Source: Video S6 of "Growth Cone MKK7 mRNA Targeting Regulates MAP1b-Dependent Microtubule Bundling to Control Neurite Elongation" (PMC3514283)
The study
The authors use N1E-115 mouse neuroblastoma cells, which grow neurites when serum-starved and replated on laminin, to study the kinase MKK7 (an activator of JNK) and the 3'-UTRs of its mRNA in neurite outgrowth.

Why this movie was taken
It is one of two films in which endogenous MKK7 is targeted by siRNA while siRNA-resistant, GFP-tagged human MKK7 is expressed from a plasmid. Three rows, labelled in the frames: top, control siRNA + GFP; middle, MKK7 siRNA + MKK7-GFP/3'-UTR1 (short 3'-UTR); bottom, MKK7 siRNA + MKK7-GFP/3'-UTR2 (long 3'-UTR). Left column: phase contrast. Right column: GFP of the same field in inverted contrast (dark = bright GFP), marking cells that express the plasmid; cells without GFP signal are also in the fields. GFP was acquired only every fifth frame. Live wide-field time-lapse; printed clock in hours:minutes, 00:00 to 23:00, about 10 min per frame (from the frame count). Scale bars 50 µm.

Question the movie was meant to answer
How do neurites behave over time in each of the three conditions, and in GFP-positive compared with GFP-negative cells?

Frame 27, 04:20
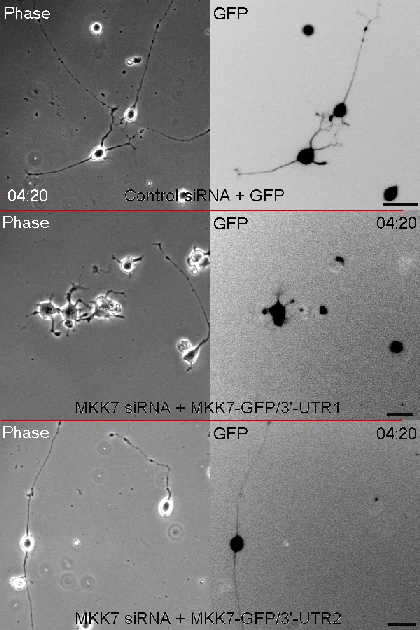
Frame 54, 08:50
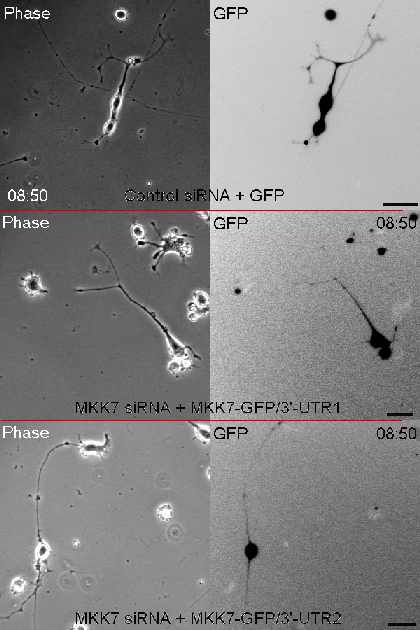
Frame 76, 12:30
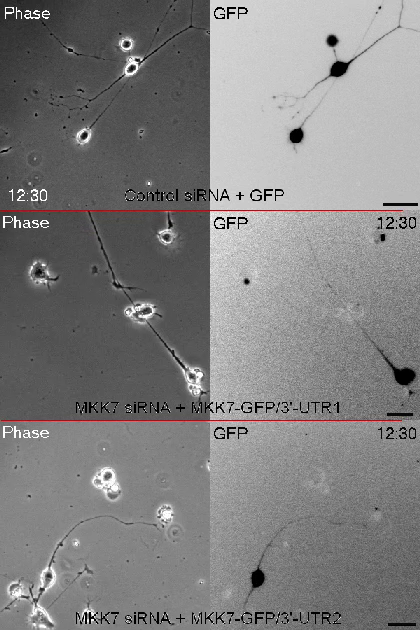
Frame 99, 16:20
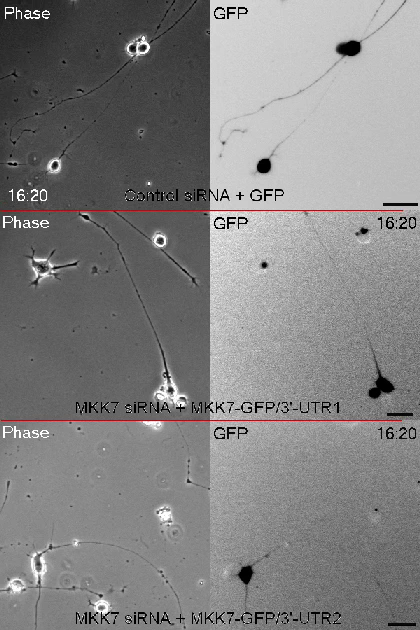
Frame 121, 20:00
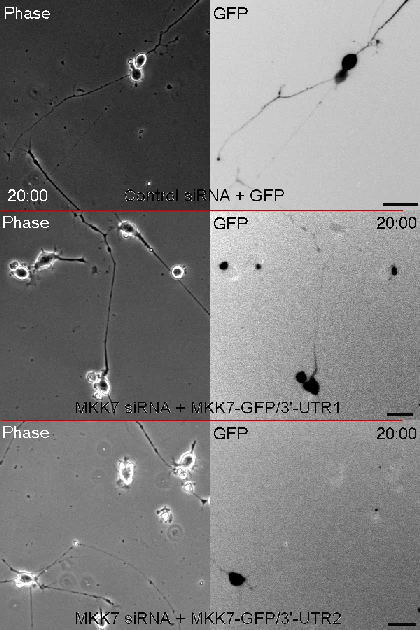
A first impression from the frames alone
A crawling cell appears to drag the rescued neurite round, and outgrowth continues in the new direction after release. From 08:20 the neurite end is joined to a cell moving down the field, and the previously near-straight shaft becomes an arch. After release near 10:40 a forked tip remains and later advances along the redirected course, past the round cell. Inference: traction by a passing cell may both lengthen and re-aim a neurite. In other neurons, towing can induce axon elongation. Growth toward the cell, followed by independent turning, is an alternative.

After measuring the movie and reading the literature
Crawling cell swings a neurite without lengthening it
In one event, a wandering cell that appeared stuck to the end of a nerve-like process swung it from pointing up to pointing sideways and down without making it longer, and after the cell left the free tip grew on from its new place, though not in the direction the cell had moved.

What cannot be tested here comes first. This is one neurite in one field; the first contact happened outside the image, no force was measured, and nothing was manipulated. Cause is therefore inferred.

What is seen is clear. A GFP-positive, UTR2-rescued neuron holds a long upper neurite that hardly moves for about five hours. At frame 50 a GFP-negative cell crawls in with the neurite's end at its rear. Over the next two hours it moves 157 µm down the field and the neurite swings with it, from near-straight to arch to hairpin. The far shaft moves before the near shaft, and a bead on it travels 102 µm in the same direction while debris on the dish stays put. GFP runs into the cell outline and ends there. Dragging is the best account (0.82). Retraction or soma movement may have helped, since the cell moved further than the bead.

The idea that the pull lengthened the neurite came out negative. Base to visible contact went from 233 to 210 µm and a bead interval from 127 to 95 µm, with errors near 5 µm. The GFP end, seen through the cell, gives 249 then 241 µm, which is within error. So the safe statement is no lengthening; real shortening is only suggested, because the cell hides the tip and beads may be transported.

The idea that growth continued along the dragged direction also failed as a heading. The cell moved straight down, later down and left. The freed, forked tip went right and down at a net 30 degrees with erratic steps. Length stayed near 211-218 µm for frames 70-74, then rose to 281 µm by frame 80. The drag set where growth restarted. The arch that lasts is held at a fixed particle from about frame 80, so it is not evidence of memory.

It was seen in 0 of 3 other movies, by sampled frames; the S5 and S6 control rows are the same footage. In S6 a second contact, on a taut UTR1 neurite, gave only a kink.

The paper's searched text and Figures 5, S7 and S8 do not mention it; S9-S11 were not opened. Towing by migrating cells, redirection by a needle and forking on release are reviewed in PMC4532915. What remains new is a filmed case of relocation without elongation. A test: move an adherent bead toward or away from the soma and compare length and heading after release.

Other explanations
(a) Growth cone grew toward and followed the cell, bending on its own (0.08). For: first contact unseen; tips turn unaided elsewhere (S9 DLK). Against: the shaft and its bead translated, with no length gain. 
(b) Neurite end detached and its own retraction or soma movement swung it in, the cell merely going along (0.1 alone; likely as a contributor). For: bead intervals fell and the cell was heading to the same soma; the cell outran the bead (88 against 57 px). Against: the end swung out in an arch and not along the chord to the soma; distal shaft moved first. 
(c) Bead shortening is retrograde transport and not shaft contraction: not excluded; the total-length result does not need it. 
(d) Drift or splice: excluded by debris and frame differences. 
(e) Lasting arch as mechanical memory: not supported; the shaft is held at a fixed particle from about frame 80.

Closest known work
Nearest opened: PMC4532915 (Heidemann & Bray 2015, passages), which reviews Weiss 1941 and Gilmour 2004 on towing of axons by migrating target cells, and Bray 1979, where needle displacement redirected growth cones along maximum tension and release of tension made them fork. Same: a moving cell displaces a neurite end; a forked tip after release. Differs: that work concerns elongation and direction set by tension; here no elongation while attached, heading not that of the cell, and the carrier is a neighbour of the same line. Primary papers not opened. 
PMC5561127 (passages): extrinsic forces move cell bodies and axons lengthen in zebrafish; differs in moving soma and lengthening. 
PMC7555211 (passages): magnetic forces direct neurite outgrowth; applied force. 
PMC5478281 (abstract only): axon zippering by tension and adhesion. 
PMC4515553 (abstract only): tools for axon mechanics.
Left as new: one filmed case of relocation without elongation by a chance neighbour.

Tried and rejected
Stretching by the cell: no gain in total or bead length while attached. Firm shortening during the drag: downgraded, since GFP-end length 249 to 241 µm is within error. Drift: rejected. Repeats: S9 DLK curve turns with no cell at its end; S9 control and JNK1, S2 control and MKK7, S5 bottom row show crossings, clusters and self-made bends. Frame 68 length (174 µm) discarded, because the cell covers the base. Static baseline fails at single frames from tracker misses (frames 20, 48).

